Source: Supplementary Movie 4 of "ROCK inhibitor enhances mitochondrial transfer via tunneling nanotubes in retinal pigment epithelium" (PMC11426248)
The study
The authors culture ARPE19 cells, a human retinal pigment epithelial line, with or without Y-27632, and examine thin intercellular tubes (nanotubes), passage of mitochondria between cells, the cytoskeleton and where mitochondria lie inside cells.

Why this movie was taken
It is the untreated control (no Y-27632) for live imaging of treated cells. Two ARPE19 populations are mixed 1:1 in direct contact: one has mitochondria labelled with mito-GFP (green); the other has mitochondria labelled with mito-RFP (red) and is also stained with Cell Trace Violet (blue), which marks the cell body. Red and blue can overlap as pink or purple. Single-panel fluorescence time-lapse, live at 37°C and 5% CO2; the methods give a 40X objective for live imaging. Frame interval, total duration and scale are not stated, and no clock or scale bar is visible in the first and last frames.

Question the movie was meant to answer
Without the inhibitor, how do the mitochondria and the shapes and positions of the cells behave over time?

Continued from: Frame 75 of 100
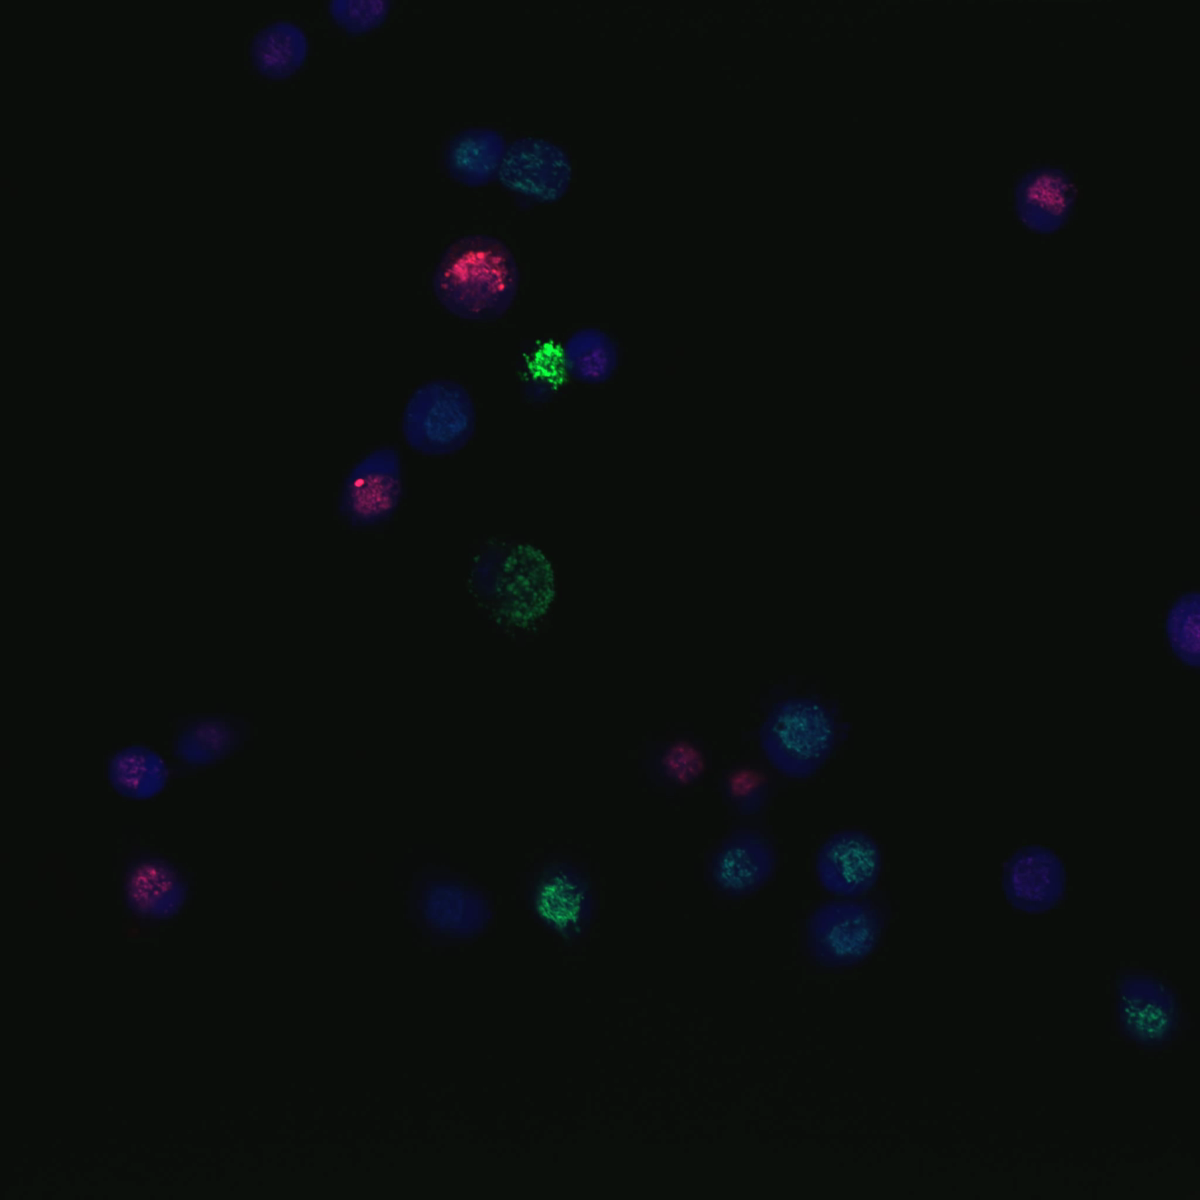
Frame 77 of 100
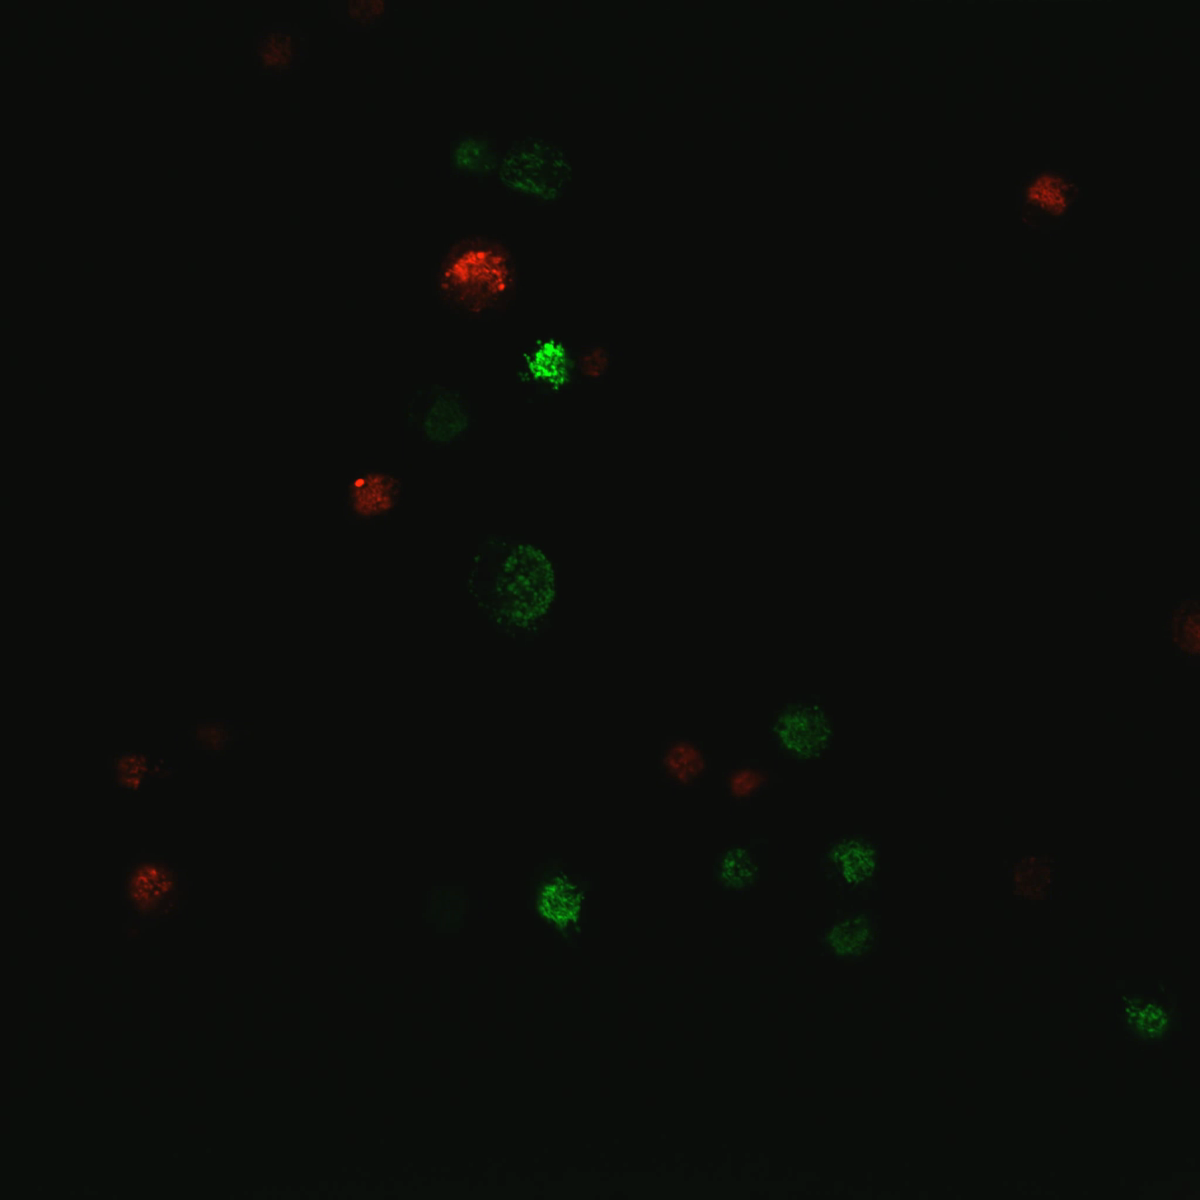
The cells stay rounded and in place, and their mitochondria keep the same compact patches. Cell Trace Violet drops out of every cell together for the third time, while mito-GFP and mito-RFP remain, so another lost channel is far likelier than dye leakage or death.

Without the dye, two cells that look almost purely violet show their probable origin: the isolated round cell to the right of the mito-GFP group, the one that slipped earlier, again has faint mito-RFP, and the dim cell beside the bright lower mito-GFP cell has only a trace of mito-GFP. Such weak labelling, probably from uneven reporter expression or focus, makes these cells poor sensors of a small donation.

The touching pair near the top both carry mito-GFP, so any exchange between them would be invisible. The informative contact is still the brightest mito-GFP cell with its mito-RFP neighbour, which again shows no detectable mito-GFP inside it.

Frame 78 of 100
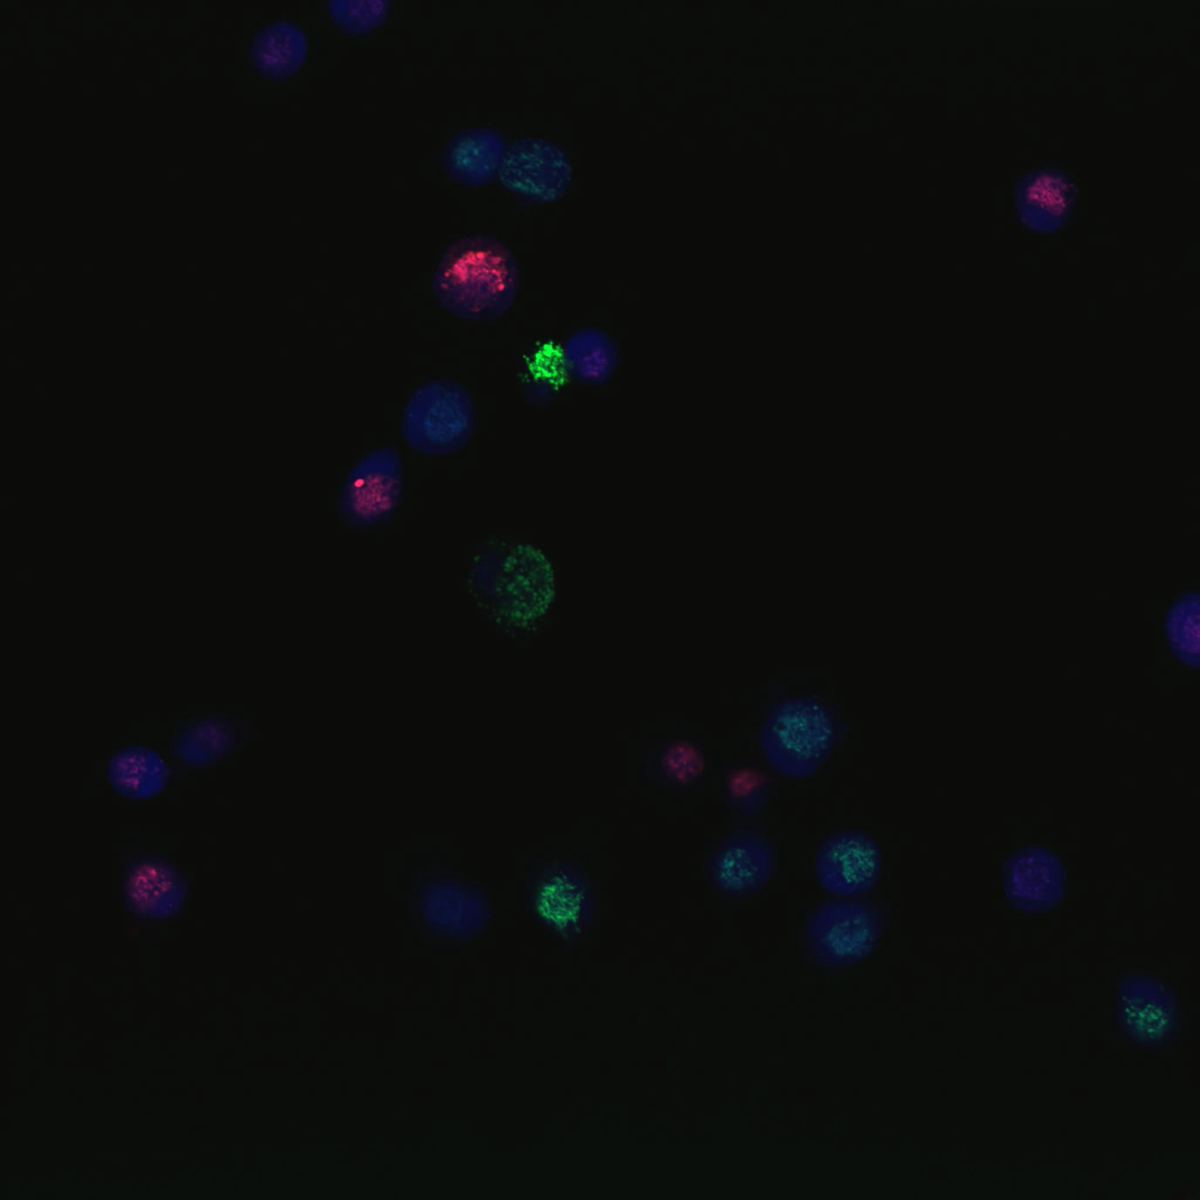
The cells do not visibly change in this step: they stay rounded and unconnected, with their mitochondria in the same patches. Cell Trace Violet returns to all of them at about its former strength, so the third loss was another one-frame gap in the channel.

The restored cell bodies show that each cell sets its own mitochondrial asymmetry. The mito-RFP cell at the upper right holds its mitochondria toward the upper side of its body, while the mito-GFP cell nearest the lower right corner and the mito-RFP cell with the bright spot hold theirs toward the lower side. A shift between channels would displace them all the same way, so the off-centre packing is probably real, perhaps set by where the nucleus and centrosome lie in each round cell.

The large mito-GFP cell has faint violet in its mitochondria-poor region, which fits a nucleus or organelle-free cytoplasm there. The mito-RFP neighbour of the brightest mito-GFP cell still shows no detectable mito-GFP.

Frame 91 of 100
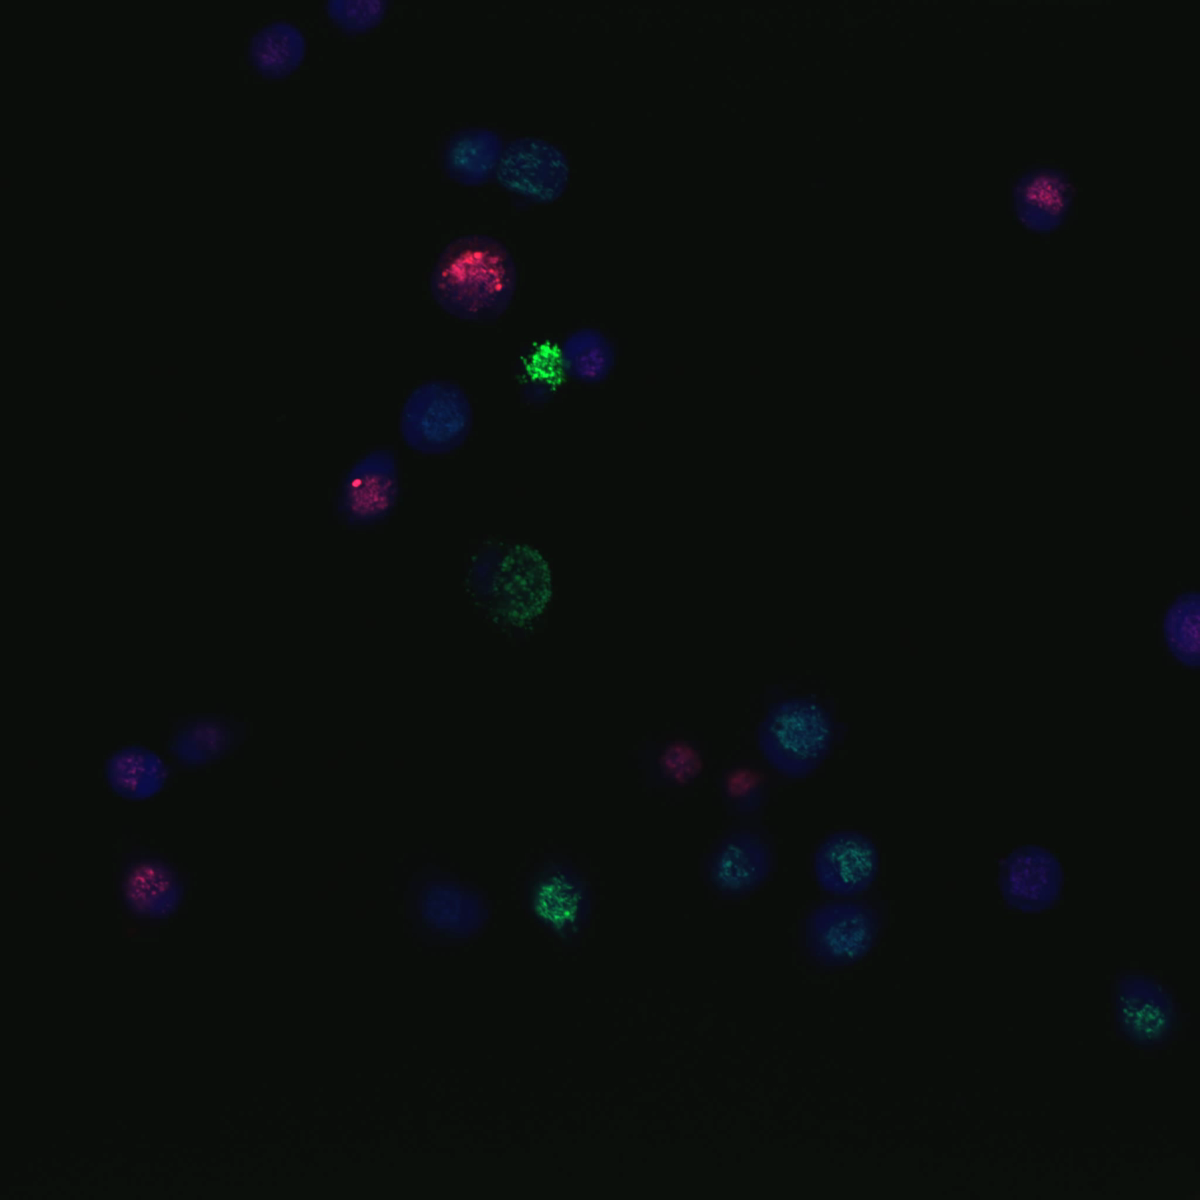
The cells remain in the same rounded, weakly attached state, and after nine-tenths of the movie none has spread, sent out a process or met a new neighbour. All of them now follow nearly the same slight drift, including the brightest mito-GFP cell and the formerly slipping cell near the right edge.

Within them, the brightest mito-GFP cell changes only the fine arrangement of its dots, probably through short-range transport or small movements of the cytoplasm. The large mito-RFP cell keeps its upper cap, the bright mito-RFP spot stays in its cell, and the large mito-GFP cell keeps its mitochondria-poor side. No mito-GFP is detectable inside the touching mito-RFP neighbour.

In other work, ARPE19 cells form nanotubes without any ROCK inhibitor, but they do so when migrating cells touch and then pull apart [PMC3310865]. These round cells neither migrate nor separate, so that route is closed to them. In the authors' companion movie with Y-27632, the cells are already spread, with branched or radiating mitochondria, in the first frame, and some later extend long arms. The lack of exchange here therefore cannot be credited to active ROCK alone; a fair comparison needs a similar starting state.

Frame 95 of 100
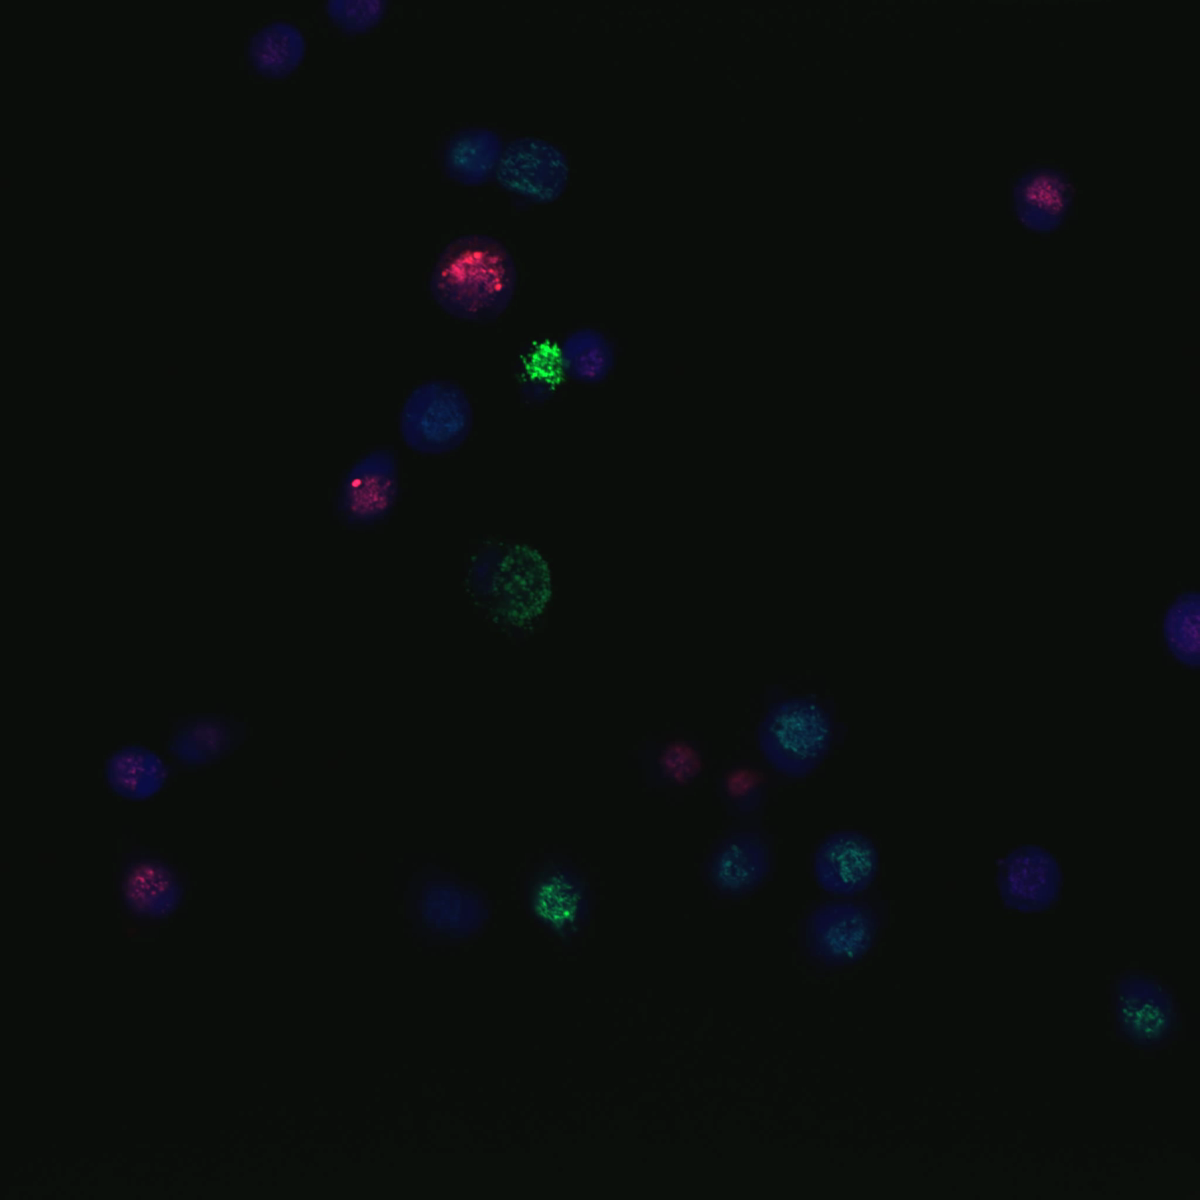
The cells show no visible change over this short interval: they stay rounded and in place, with no new process, bridge or contact.

Their mitochondria also keep nearly the same pattern. The dots in the large mito-GFP cell can be matched one to one, and the brightest mito-GFP cell keeps its cluster shape, with differences no larger than frame-to-frame flicker. The organelles are therefore drifting slowly within a confined patch rather than making long runs. In spread cells, kinesin and dynein can carry mitochondria micrometres along microtubules within seconds to minutes, so here either such runs are rare, probably because the rounded cells have crowded tracks, or the frames are too closely spaced to catch them.

The touching mito-RFP neighbour still shows no detectable mito-GFP. With so little movement inside the possible donor, delivery of mitochondria to the contact may itself be limiting, quite apart from whether a bridge exists.

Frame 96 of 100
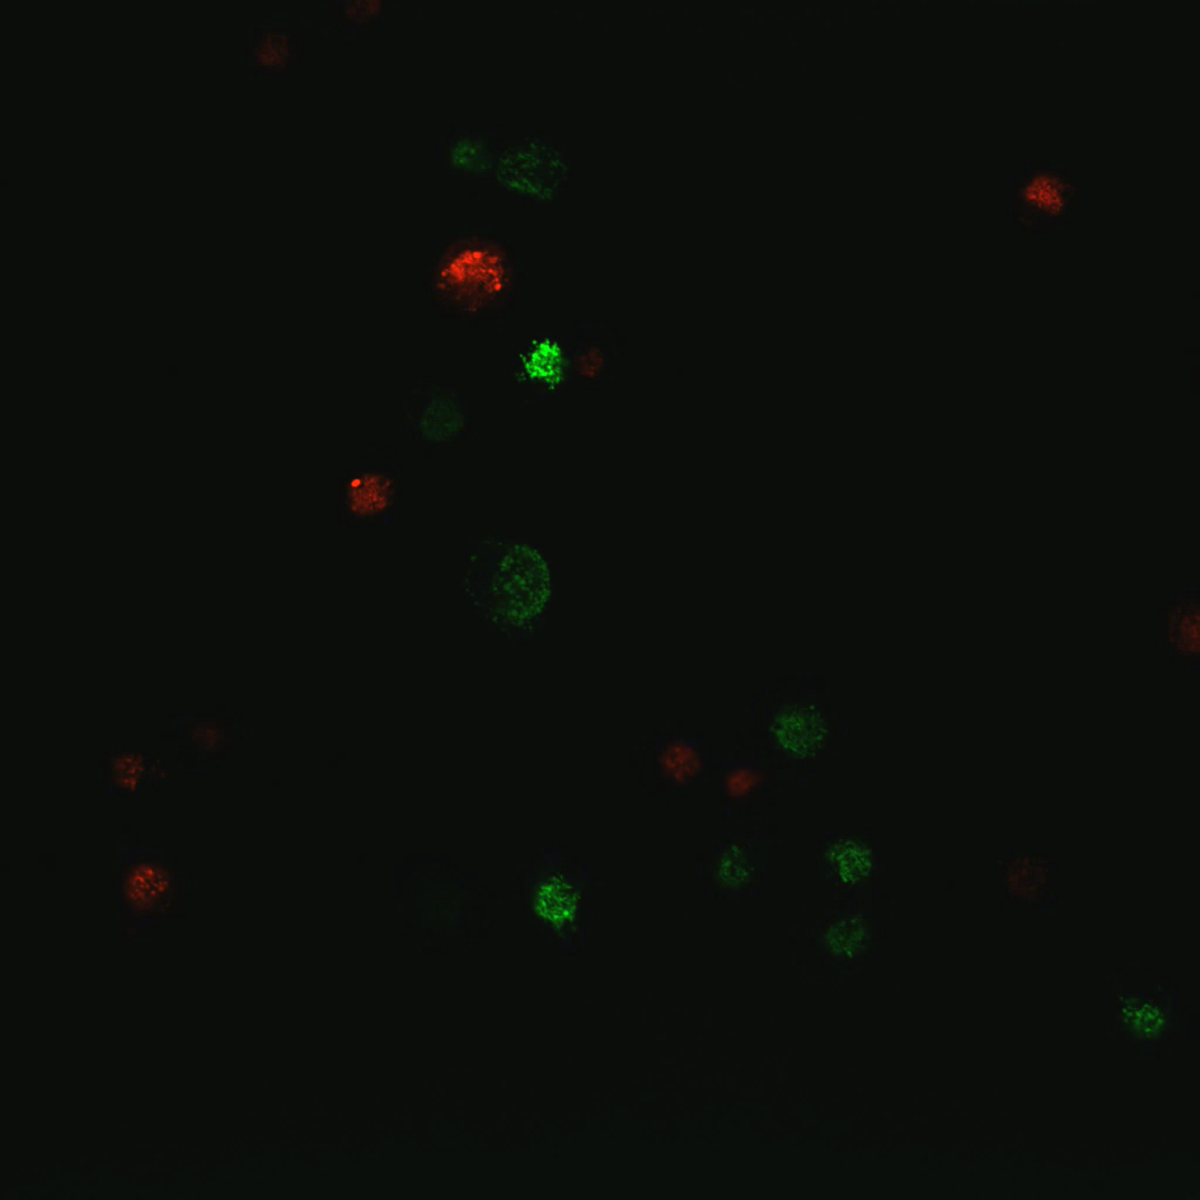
The cells do nothing new in this step: they stay rounded and separate, and their mitochondria keep the same patches. Cell Trace Violet drops out of every cell together for the fourth time while mito-GFP and mito-RFP persist, so this is again most likely a lost channel rather than dye leakage or death.

Near the end of the movie, the cells with readable label still show mainly mito-GFP or mito-RFP, as at the first gap. The mito-RFP neighbour of the brightest mito-GFP cell shows only its own faint label inside it, so long contact has brought no detectable exchange.

The two small mito-RFP cells beside the mito-GFP group look hazy now, especially the smaller one, but their mitochondria were brighter and more distinct at the start and again near mid-movie. Their haze has come and gone together with the dimming of other cells nearby, so they are probably drifting in and out of focus rather than losing mitochondrial structure. They are weak tests of transfer for that reason, and no damage needs to be assumed.

